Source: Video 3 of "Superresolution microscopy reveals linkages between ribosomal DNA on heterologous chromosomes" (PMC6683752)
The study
The authors use fluorescence microscopy of human and mouse cells to study how the rDNA repeats, carried in humans on the short arms of the acrocentric chromosomes, are arranged relative to each other and how they behave in cell division.

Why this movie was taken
It is a drug-treatment movie, to be compared with untreated mitosis. Human RPE1 cells (hTERT-immortalised) stably express eGFP-UBF, a tagged rDNA transcription factor used as a live marker of rDNA loci. Dexrazoxane (500 µM), a catalytic inhibitor of topoisomerase II, was added shortly before imaging. Left panel: eGFP-UBF alone (white), magnified 1.5× relative to the right panel. Right panel: phase contrast with eGFP-UBF in green. Spinning disk confocal, one image every 30 s; the legend says single-plane, though the methods describe Z-stacks and projections. The printed clock gives minutes after imaging began, 0 to 71 min. Scale bars 10 µm.

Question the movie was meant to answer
How do the eGFP-UBF-marked rDNA loci, and the cell, behave through mitosis when topoisomerase II is inhibited?

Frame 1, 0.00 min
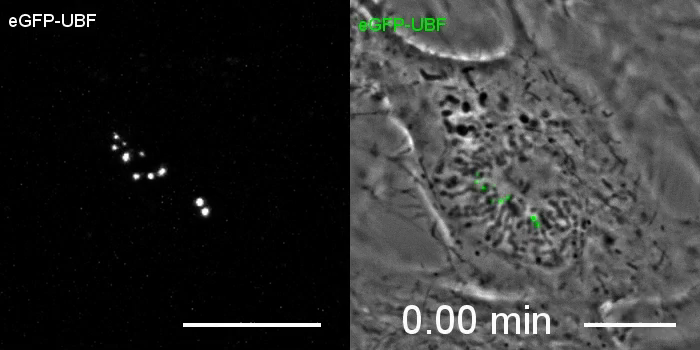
This RPE1 cell has entered mitosis and is probably in prometaphase. Its chromosomes are condensed into separate dark rods in phase contrast, many with arms pointing outward from a clearer central region where a spindle is presumably forming, and no nucleolus or complete nuclear outline is evident.

Human rDNA sits in tandem arrays on the short arms of five acrocentric chromosome pairs. UBF coats active arrays and is known to stay on them through mitosis after Pol I transcription shuts down, so eGFP-UBF marks rDNA while the nucleolus is disassembled. Here it resolves into about nine or ten foci of unequal brightness, compatible with differing array size or UBF loading. Most lie in a loose chain along the inner ends of chromosomes, with two bright foci set apart; whether those are sister arrays or two different chromosomes cannot be told yet.

Replication leaves sister DNAs intertwined, and repeats sharing a nucleolus could also become entangled between chromosomes. Topoisomerase II removes such links by passing one duplex through another. Dexrazoxane locks the enzyme as a closed clamp, largely without leaving breaks. Since this cell was already condensed near drug addition, the movie chiefly tests later steps: congression, rDNA separation in anaphase, and cytokinesis.

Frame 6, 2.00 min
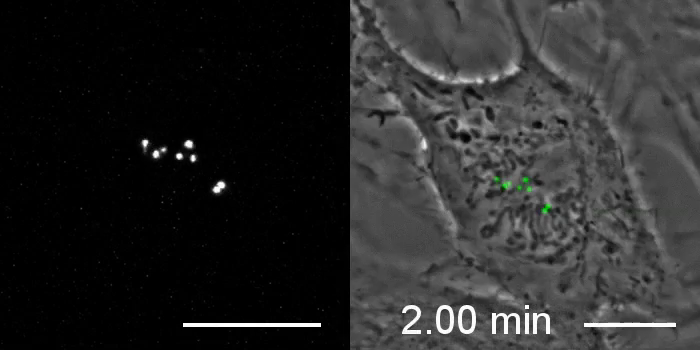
The chromosomes are still moving under prometaphase forces, and the rDNA loci are being drawn closer together. The foci span about 6 µm along their long axis, down from about 8 µm, while the chromosomes beside them keep their arms pointing away from the clear, presumably spindle-containing region. Human rDNA lies close to the acrocentric centromere, so kinetochore pulling probably brings the foci inward while arms trail or are pushed outward.

Within the main group, foci merge and resolve again between time points. Some of that may be overlap in projection, so it is not evidence of fusion. The separate bright pair closes into nearly one spot, then resolves at a different angle, its members never more than about 1 µm apart. This favours sister arrays or otherwise linked loci, without proving it.

Nothing here is yet attributable to dexrazoxane: individual loci remain mobile, and sister separation is not yet being tested. The scattered peripheral rods are probably mitochondria rather than chromosomes.

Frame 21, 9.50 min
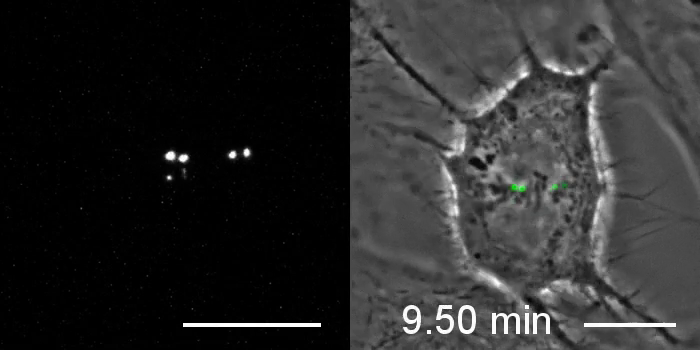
The cell has reached metaphase or is very close to it: its chromosomes have congressed into a narrow equatorial plate, with clear, probably spindle-filled regions on both sides. Most rDNA loci join this line by about 5.5 min as their axis rotates, and chromosome arms later appear as short parallel rods across the plate. The cell margin also retracts, leaving thin fibres, as expected for mitotic rounding.

At least one rDNA-bearing chromosome seems to congress late. A faint focus leaves the line from 5 min and lies about 3 µm toward one pole by 6.5–7 min. At 8 min a faint focus, perhaps a different one, is about 4 µm out, and it closes to about 1 µm by 9.5 min; another remains about 1.6 µm out. The four brightest foci lie along the plate. Fewer foci probably reflects overlap or loss from focus rather than UBF release.

The formerly separate pair opens to about 1.6 µm along the plate, then closes to 1 µm. This weakens my sister-array reading, since bioriented sisters should separate mainly along the spindle axis; two acrocentrics, perhaps linked, now seem likelier.

Congression proceeds despite dexrazoxane, though the drug may not yet be fully effective.

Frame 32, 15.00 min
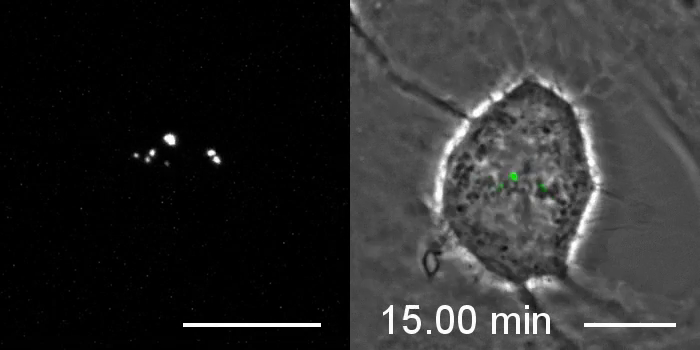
The cell is holding in metaphase: its chromosomes remain in one equatorial band, with no sister masses parting, while its margin finishes retracting into a rounder outline. Individual loci still move within this plate. The two brightest rDNA foci, about 1 µm apart at first, converge by 11.5-13 min into an elongated signal and then nearly a single spot. From about 14 min this spot lies roughly 1 µm off the line of the other foci, toward one pole. A metaphase oscillation or local plate bowing is likelier than anaphase, because the rest stays in place. The merging could be overlap in depth or loci that are linked; UBF alone cannot distinguish these.

The other bright pair tilts oblique to the spindle axis but stays within about 1.2 µm, so sister arrays remain possible and my case for two chromosomes is weaker.

Metaphase has lasted at least 5.5 min, too short to infer drug-induced delay. Linkage in these arrays will be tested when cohesin is cleaved.

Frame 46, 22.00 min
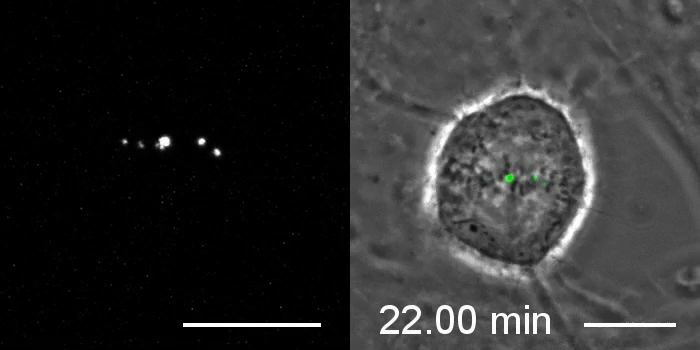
The cell is still in metaphase and has finished most of its rounding: the corner at one pole detaches and the outline shortens from about 21 to 18.5 µm, while short chromosome arms stay aligned in one plate with no sister masses parting.

The off-line bright rDNA signal stretches along the spindle axis at 16 min and rejoins the other loci by about 17.5–18.5 min. This return supports chromosome oscillation or plate flexing rather than early separation. Near it, smaller foci resolve and merge, so overlap still limits counting.

The other bright pair opens from about 0.5 to 1.5–1.9 µm and lies mainly along the spindle axis from 18.5 to 20 min. It then opens and closes repeatedly between about 0.9 and 1.4 µm at a more oblique angle. Sister arrays under fluctuating kinetochore tension could do the former; the later angle fits two chromosomes better. No UBF thread joins them.

Metaphase has now lasted at least 12.5 min. In HeLa cells a bisdioxopiperazine lengthened metaphase from about 20 to 32 min on average, with wide scatter (PMC7231051), so this duration could still be normal.

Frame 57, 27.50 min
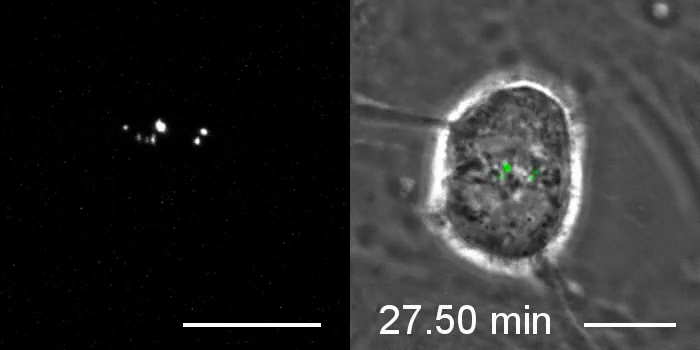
The cell is changing shape as if anaphase has begun, although its sister chromatids have not visibly parted. From about 25.5–26 min its pole-to-pole length grows from roughly 18 to 19.5 µm while its equator narrows from about 16 to 13 µm. Elongation of this kind commonly accompanies anaphase, but tension from the remaining retraction fibres could also contribute. The chromosome band looks broader and less even at 27.5 min, without two clearly parted sister sets.

From about 25.5 min the brightest rDNA signal again sits toward one pole, ending about 1 µm from a row of smaller foci. Similar excursions reversed earlier, so this alone does not show sister separation. The other bright pair is about 1.5 µm apart at 22.5 min, mainly along the spindle axis. It closes to about 0.5 µm by 24–25.5 min, then reopens to about 0.85 µm, still mostly along that axis. This revives the sister-array reading, with the arrays still held by cohesin, DNA links or both, although rotation in depth could also shorten the distance.

Sisters that cannot part would hide anaphase onset, so the shape change puts it only at or before about 26 min. Metaphase then lasted roughly 16 min or less, and dexrazoxane imposed no obvious long arrest; in the same study's untreated cell the rDNA stayed aligned for about 15 min.

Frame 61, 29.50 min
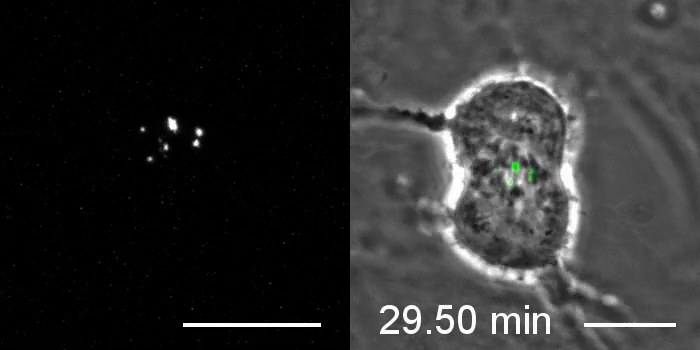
The cell has entered anaphase, and a cleavage furrow is closing while its chromosomes remain near the equator. The equatorial waist narrows from about 13 to 10 µm, mostly after 28.5 min. The plate loosens into rods drawn out along the spindle axis, but no two separate sister sets form. In the same study's untreated cell, the rDNA sets parted 5–6 min before a furrow appeared and were about 10 µm apart by then. Cohesin has therefore probably been cleaved here too, perhaps several minutes ago, with spindle force and RhoA-driven contraction under way while DNA entanglements hold chromatids together. This is the first behaviour that fits topoisomerase II inhibition.

The rDNA separates unequally. The outlying dim foci move to about 2.2 µm apart, and the brightest signal to about 1.7 µm from the nearest opposite focus, though its far greater brightness makes them doubtful as sisters. The other bright pair first closes to about 0.4 µm, then opens to about 0.8 µm along the spindle axis, as still-linked sister arrays would. No UBF thread is visible.

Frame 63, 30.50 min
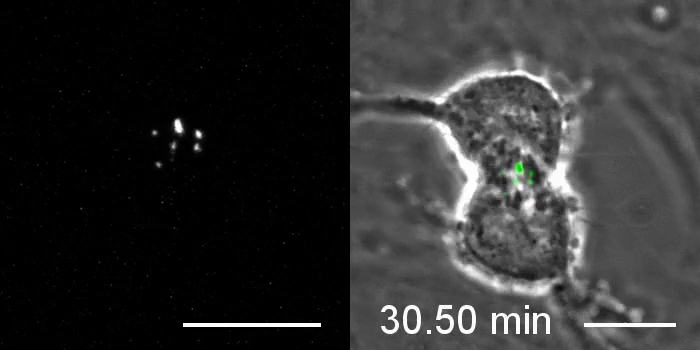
The cell's cleavage furrow is now tightening around chromosomes that have only partly cleared the equator. The waist narrows from roughly 10 to 7.5 µm while the cell lengthens by about 2 µm, so RhoA-driven contraction and probably spindle elongation continue despite the segregation problem. Dark bodies, probably chromosome masses, have edged into both future daughters, roughly 4–5 µm apart, while other dark material remains within the furrow. Some chromatids may now be parting incompletely.

The rDNA stays at the waist, between these bodies. The foci crowd from about 4.1 to 3.2 µm across the spindle axis, probably squeezed inward by the furrow, yet hardly separate along it: the dim outer foci stay near 2.3 µm and the side pair opens only from about 0.8 to 1 µm. The brightest signal stretches slightly toward the poles, perhaps an array under tension. Unresolved catenation would explain this lag, though UBF cannot show whether the links lie in rDNA or the arms.

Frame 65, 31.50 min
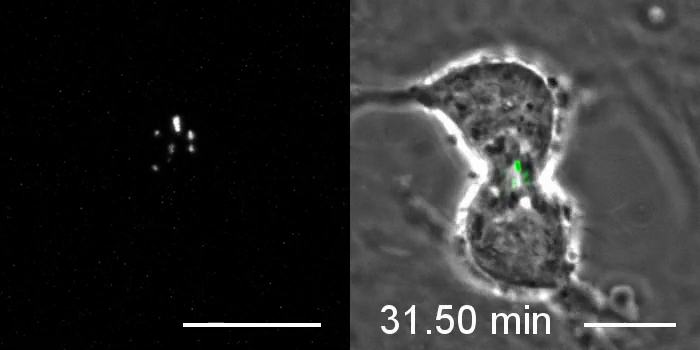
The cell is driving cytokinesis into chromosomes that are still joined across the equator. The furrow narrows from about 7.5 to 5.5 µm while the cell lengthens further, so actomyosin contraction and probably anaphase B spindle elongation continue. Dark chromosome bodies now lie roughly 5–6 µm apart on the two sides of the waist, with dark strands running between them along the spindle axis. This looks like partial segregation with trailing chromatin: kinetochore ends probably move poleward while catenated DNA holds the rest back. Trailing strands alone are not abnormal; the same study's untreated cell shows some in mid-anaphase, but they clear before its furrow closes.

The rDNA remains among these strands, behind the dark bodies, whereas in the untreated cell it travels with the chromosome masses. Its foci are squeezed from about 3.3 to 2.7 µm across the axis. Along it, the dim outer foci gain only about 0.2 µm, within measurement error, and the side pair stays near 1 µm. The brightest signal becomes narrower and longer, and its gap to the faint central focus widens from about 1.5 to 1.9 µm. Such stretching fits linked arrays under tension, although furrow compression could contribute. No continuous UBF thread is visible, but UBF-free DNA would go undetected.

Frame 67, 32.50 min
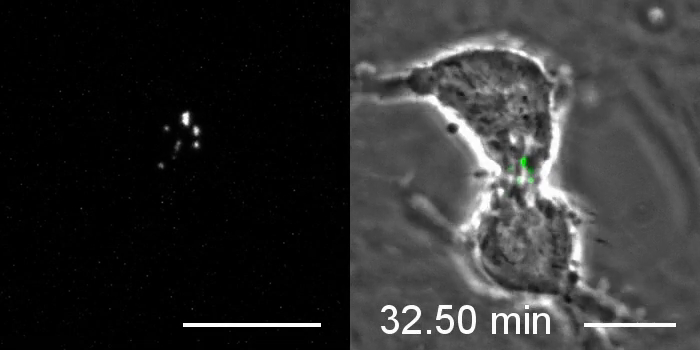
The cell keeps cutting toward chromatin that still spans its division plane. The furrow narrows from about 5.5 to 4–4.5 µm, one side advancing much more than the other, so the contractile ring is probably closing eccentrically. Dark strands still run through the waist, and the daughter poles move apart by another 1–2 µm.

The rDNA loci shift together by roughly 0.7 µm, mainly away from the advancing side, keeping their arrangement. They appear to be carried with a connected chromatin bundle rather than pulled individually to the poles. Along the axis they gain little: the dim outer foci reach about 2.7 µm, the brightest signal and the faint central focus about 2 µm, and the side pair stays near 1 µm. The brightest signal no longer elongates, so its earlier stretch is weak evidence for rising tension. The central focus has a faint oblique tail, possibly a stretched array or merely overlapping foci.

Persistent catenation remains the likeliest cause, although these frames do not show where the links lie.

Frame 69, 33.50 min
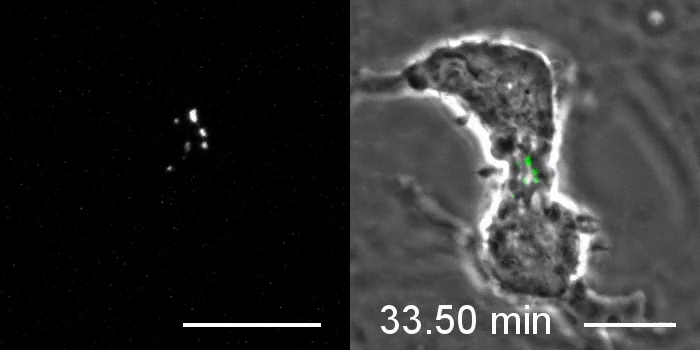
The furrow has stopped narrowing, at least for this minute, so the cell is holding a neck around its lagging chromatin. The waist stays about 4 µm wide, while its two flanks drift apart along the spindle axis and draw it into a longer, oblique neck. Trapped chromatin may be resisting the contractile ring, but a pause this short could also be normal. Dark strands still cross the neck, and a compact dark body, possibly chromosome mass, becomes clearer at its entrance to one daughter.

The rDNA again shifts sideways together by about 0.6 µm. Along the axis, however, the dim outer foci separate from about 2.7 to 3.4 µm, their clearest gain in several minutes, whereas the brightest signal and central focus reach only about 2.2 µm and the side pair stays near 1 µm. Loci are therefore yielding unequally, as expected if some carry more residual linkage or less poleward pull. UBF cannot distinguish release from stretching of the intervening DNA.

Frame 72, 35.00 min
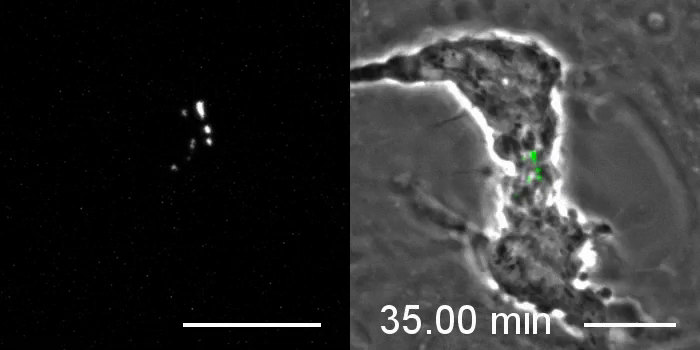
The cell has begun leaving mitosis while its chromatin is still trapped in the neck. Both daughters are respreading along their old retraction tracks: cytoplasm pushes into the side process of one, and the other lengthens away from the furrow as its round outline breaks up. Falling Cdk1 activity probably permits this, so mitotic exit is not waiting for DNA separation.

The furrow still does not narrow, staying near 4–4.3 µm for at least 2 min. In the same study's untreated cell it closed from about 10 to under 2 µm in some 4 min without such a pause. Obstruction by chromatin is therefore more plausible, although traction from the spreading daughters could also oppose the ring. Dark bodies persist at the neck entrance on one side, with strands below.

The rDNA continues to yield unequally. The dim outer foci separate from about 3.5 to 4 µm, and the brightest signal, again elongating, moves from about 2.2 to 2.7 µm from the central focus, whose faint trail points toward the opposite daughter. The side pair remains near 1 µm. These arrays, or the DNA flanking them, are probably being stretched rather than freely released.

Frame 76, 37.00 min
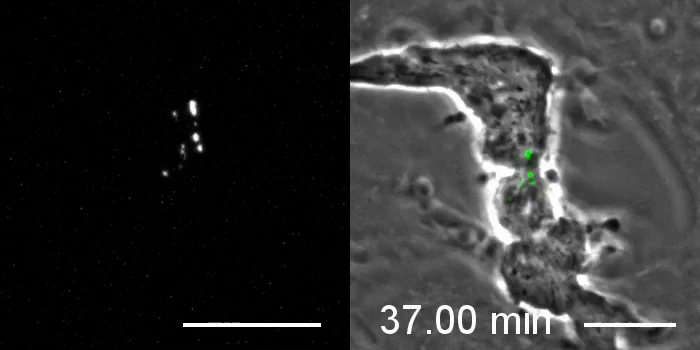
The cell has resumed cytokinesis around chromatin that is still trapped, so the furrow's pause was not a permanent block. The waist holds near 4–4.5 µm until about 36.5 min, then tightens to roughly 3 µm as one flank cuts in sharply. Beyond it, the former neck bulges into a lobe holding a dark body, perhaps lagging chromosome mass. Both daughters keep spreading.

The ring is now closing between rDNA loci: the brightest signal and one dim outer focus lie on one side, the remaining foci on the other. Across this cut, the brightest signal separates from the nearer member of the side pair from about 1.5 to 2.1 µm, and a weak spot appears between them from about 36 min, possibly stretched rDNA bearing little UBF. The dim outer foci reach only about 4.3 µm. The side pair stays within 1 µm and seems destined for one daughter, as expected for linked sisters missegregating together or two chromosomes travelling together.

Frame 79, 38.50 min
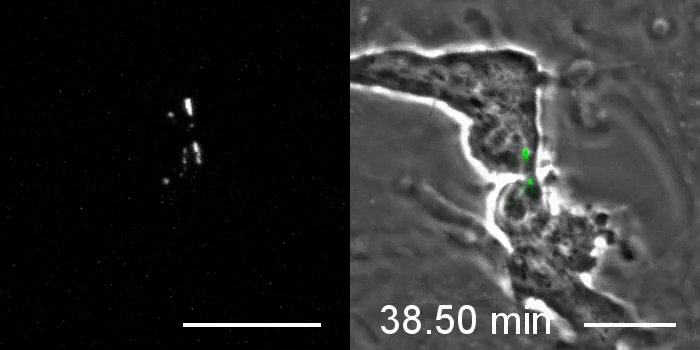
The furrow is closing onto chromatin that still appears to bridge the daughters. The neck narrows from about 3 to 1.5 µm, cutting in mainly from one flank, yet a dark strand remains between the rDNA groups on either side. The bridge is probably catenated DNA under tension, although some of the dark material could be compacted midzone or cytoplasm.

The rDNA groups now separate steadily: the brightest signal moves from about 2.2 to 2.9 µm from the nearer side-pair member, and the dim outer foci reach about 4.8 µm. The weak intervening spot stays closer to the brightest signal, so the gap opens mostly at the cut. The brightest signal lengthens along the axis and the side pair blurs into one streak, as stretched arrays might, but no continuous UBF thread crosses.

Both daughters keep spreading, and one still blebs. Rounded bodies sharpen beside the neck, possibly early reforming nuclei or lobes of lagging chromatin.

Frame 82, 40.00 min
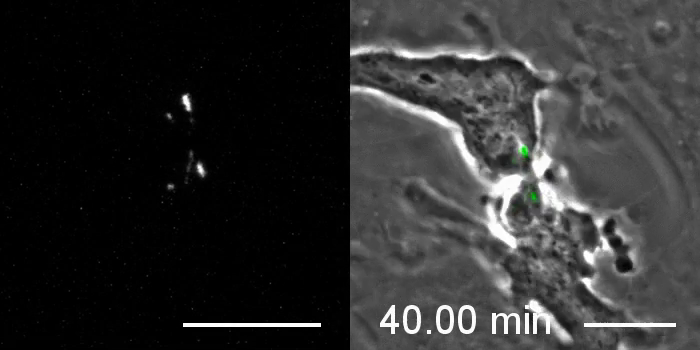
The two sides of the furrow are now pulling their rDNA apart faster, as if a restraint were yielding, while a thin bridge probably still joins the daughters. The brightest signal and the side pair separate from about 3.3 to 5 µm centre to centre, roughly 1 µm/min. Most of that comes from the side pair, which moves deeper into its daughter and shortens from a streak to a compact body. That looks like recoil of a stretched array, perhaps after its link broke or was resolved by residual topoisomerase II, though rotation could also shorten it.

The faint central rDNA yields less: it now forms a thin beaded trail pointing back to the neck, the best sign so far of a stretched array. The dim outer foci gain only about 0.3 µm.

The neck stays near 1.3–1.5 µm wide, while the dark strand fades at its tightest point. Severed DNA, mere thinning or a change in overlying cytoplasm could explain this; abscission is not shown. The daughters keep flattening.

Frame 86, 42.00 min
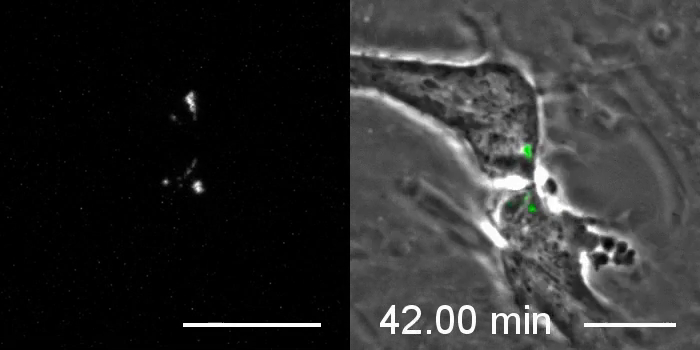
The rDNA on each side keeps withdrawing from the division plane, now at a steadier, slower pace. The brightest signal and the side pair separate from about 5 to 6.1 µm, roughly 0.6 µm/min, mostly because the side pair moves deeper into its daughter. This looks less like sudden recoil than continued transport or relaxation after a restraint weakened. The dim outer foci instead come closer, from about 5.1 to 4.7 µm, so the daughters' chromatin is probably rotating or rearranging locally rather than moving poleward as a unit.

The beaded trail remains stretched toward the neck, but its tip draws back and tilts. Opposite it, the brightest array broadens into a wedge with a short tail, perhaps absorbing the weak spot nearby. The UBF-free gap grows from about 2.2 to 3 µm, so rDNA has cleared the cut, although unmarked DNA could still span it.

The neck thins below about 1 µm as the flanking clefts almost meet. Its dark contents become hard to resolve, so neither DNA severing nor abscission is established.

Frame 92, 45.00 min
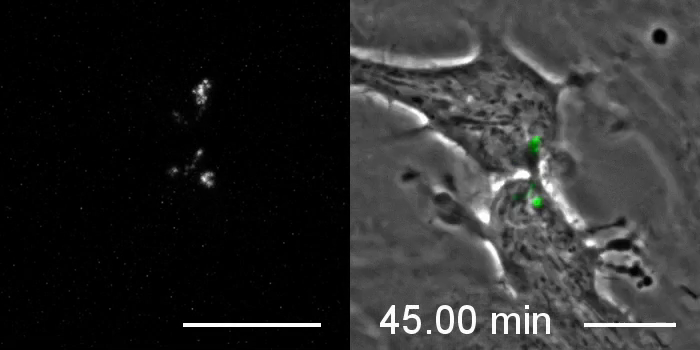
The daughters are in telophase and their rDNA has nearly stopped withdrawing, probably while still tethered through the neck. The brightest array and the side pair end about 6.3 µm apart, against 6.1 µm before, and the UBF-free gap no longer grows. The dim outer foci draw closer, to about 3.9 µm. A dark wedge now runs from the brightest array into the neck, opposite the beaded trail whose tip stays at its other end. Unmarked bridge DNA could link them, which makes complete severing at 40 min less likely, although dense cytoplasm could look similar.

Both bright arrays loosen into clusters of small puncta, clearest from about 44.5 min. This fits decondensing rDNA as Pol I transcription resumes, though UBF does not report transcription. One daughter develops a smooth, probably nuclear outline from 42.5 to 44.5 min, apparently lobed beside the trail, as if the envelope formed around trailing chromatin. Both daughters keep flattening; abscission is still unproven.

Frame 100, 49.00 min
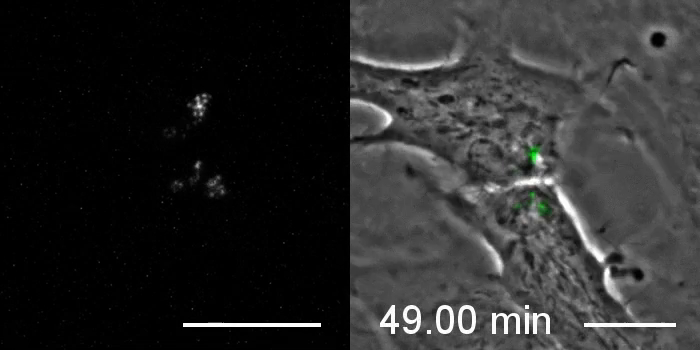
The daughters are moving into early G1, with their nuclei still shaped by the failed separation. In the daughter with the brightest array, at least two rounded outlines become clear beside and above the rDNA from about 46.5 min. They are probably nuclear lobes or separate micronuclei, built as envelope closed around poorly gathered chromatin.

The rDNA has stopped withdrawing: the brightest array and side pair go from about 6.3 to 5.9 µm apart, and the dim outer foci stay near 3.8 µm. Poleward pull has evidently ended. Both bright arrays stay punctate and the side pair spreads to about 1.5 µm. In the other daughter, the dim focus loosens into a diffuse patch about 1 µm wide, and a string of very faint puncta runs toward it from the brightest array, possibly drawn-out rDNA. These changes support continued rDNA decondensation as nucleoli probably begin to reform.

The dark wedge still crosses the neck until about 47 min, then shrinks to a stub as a nearly continuous bright boundary forms between the flattening daughters. The bridge may have thinned, broken or been hidden by their contact. The beaded trail still points at this boundary without recoiling, so I would not yet call it severed.

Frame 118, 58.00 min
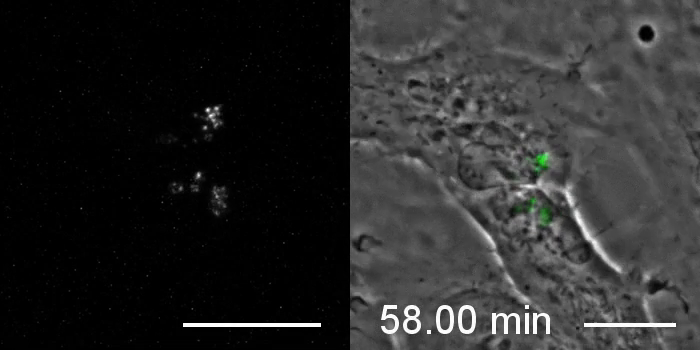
The daughters are in early G1, each building a nucleus that is probably lobed or fragmented, so the failed separation now marks both cells. The rounded outline in the daughter with the brightest array sharpens and swells slightly, from about 4 to 5 µm. From about 55 min its sister also shows several rounded outlines around a cleft below the beaded trail. Such shapes suggest that envelope sealed around chromatin the spindle never gathered, although vacuoles could account for some of them.

The rDNA stays about 6 µm apart across the boundary, and the dim outer foci near 3.7 µm. The side pair's cluster lengthens from about 1.5 to 2.3 µm and remains punctate, supporting further decondensation; the brightest array is still clustered too. The beaded trail shortens only slightly.

A dark strand interrupts the bright boundary again at 50.5–52 min, so its loss by 49 min was probably concealment rather than breakage. The boundary then closes over it as the daughters flatten together; bridge severing and abscission remain unproven.

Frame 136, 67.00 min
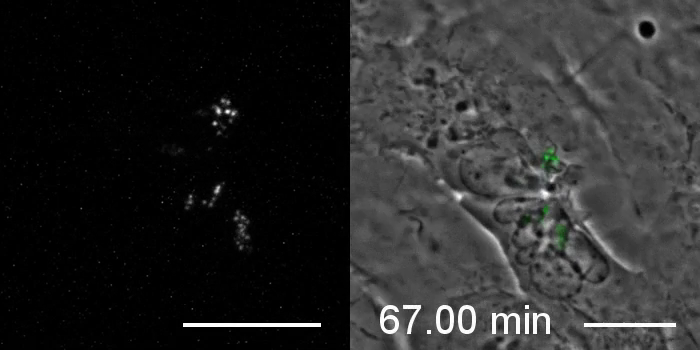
The daughters are in early G1, with swelling nuclei that keep the misshapen form left by failed separation. In the daughter carrying the side pair, five or six rounded lobes sharpen from about 61 min around a shared cleft beside the rDNA. Their smooth outlines and dark inner specks make vacuoles less likely than I suggested, and fit envelope sealed around chromatin that stayed tethered. The sister shows a large smooth outline too.

The rDNA separates again: the brightest array and side pair move from about 6 to 8.5 µm apart, mostly after 59.5 min. With the spindle presumably gone, nuclear swelling and daughter spreading probably drive this. The side pair's punctate cluster lengthens to about 3 µm, probably by further decondensation.

The beaded trail lengthens from about 1.3 to 1.9 µm, still pointing at the old neck, so a bridge may still be holding it. Dark bodies appear at this junction from 64 min; midbody material, bridge remnants or membrane folds are possible, and abscission remains unproven.

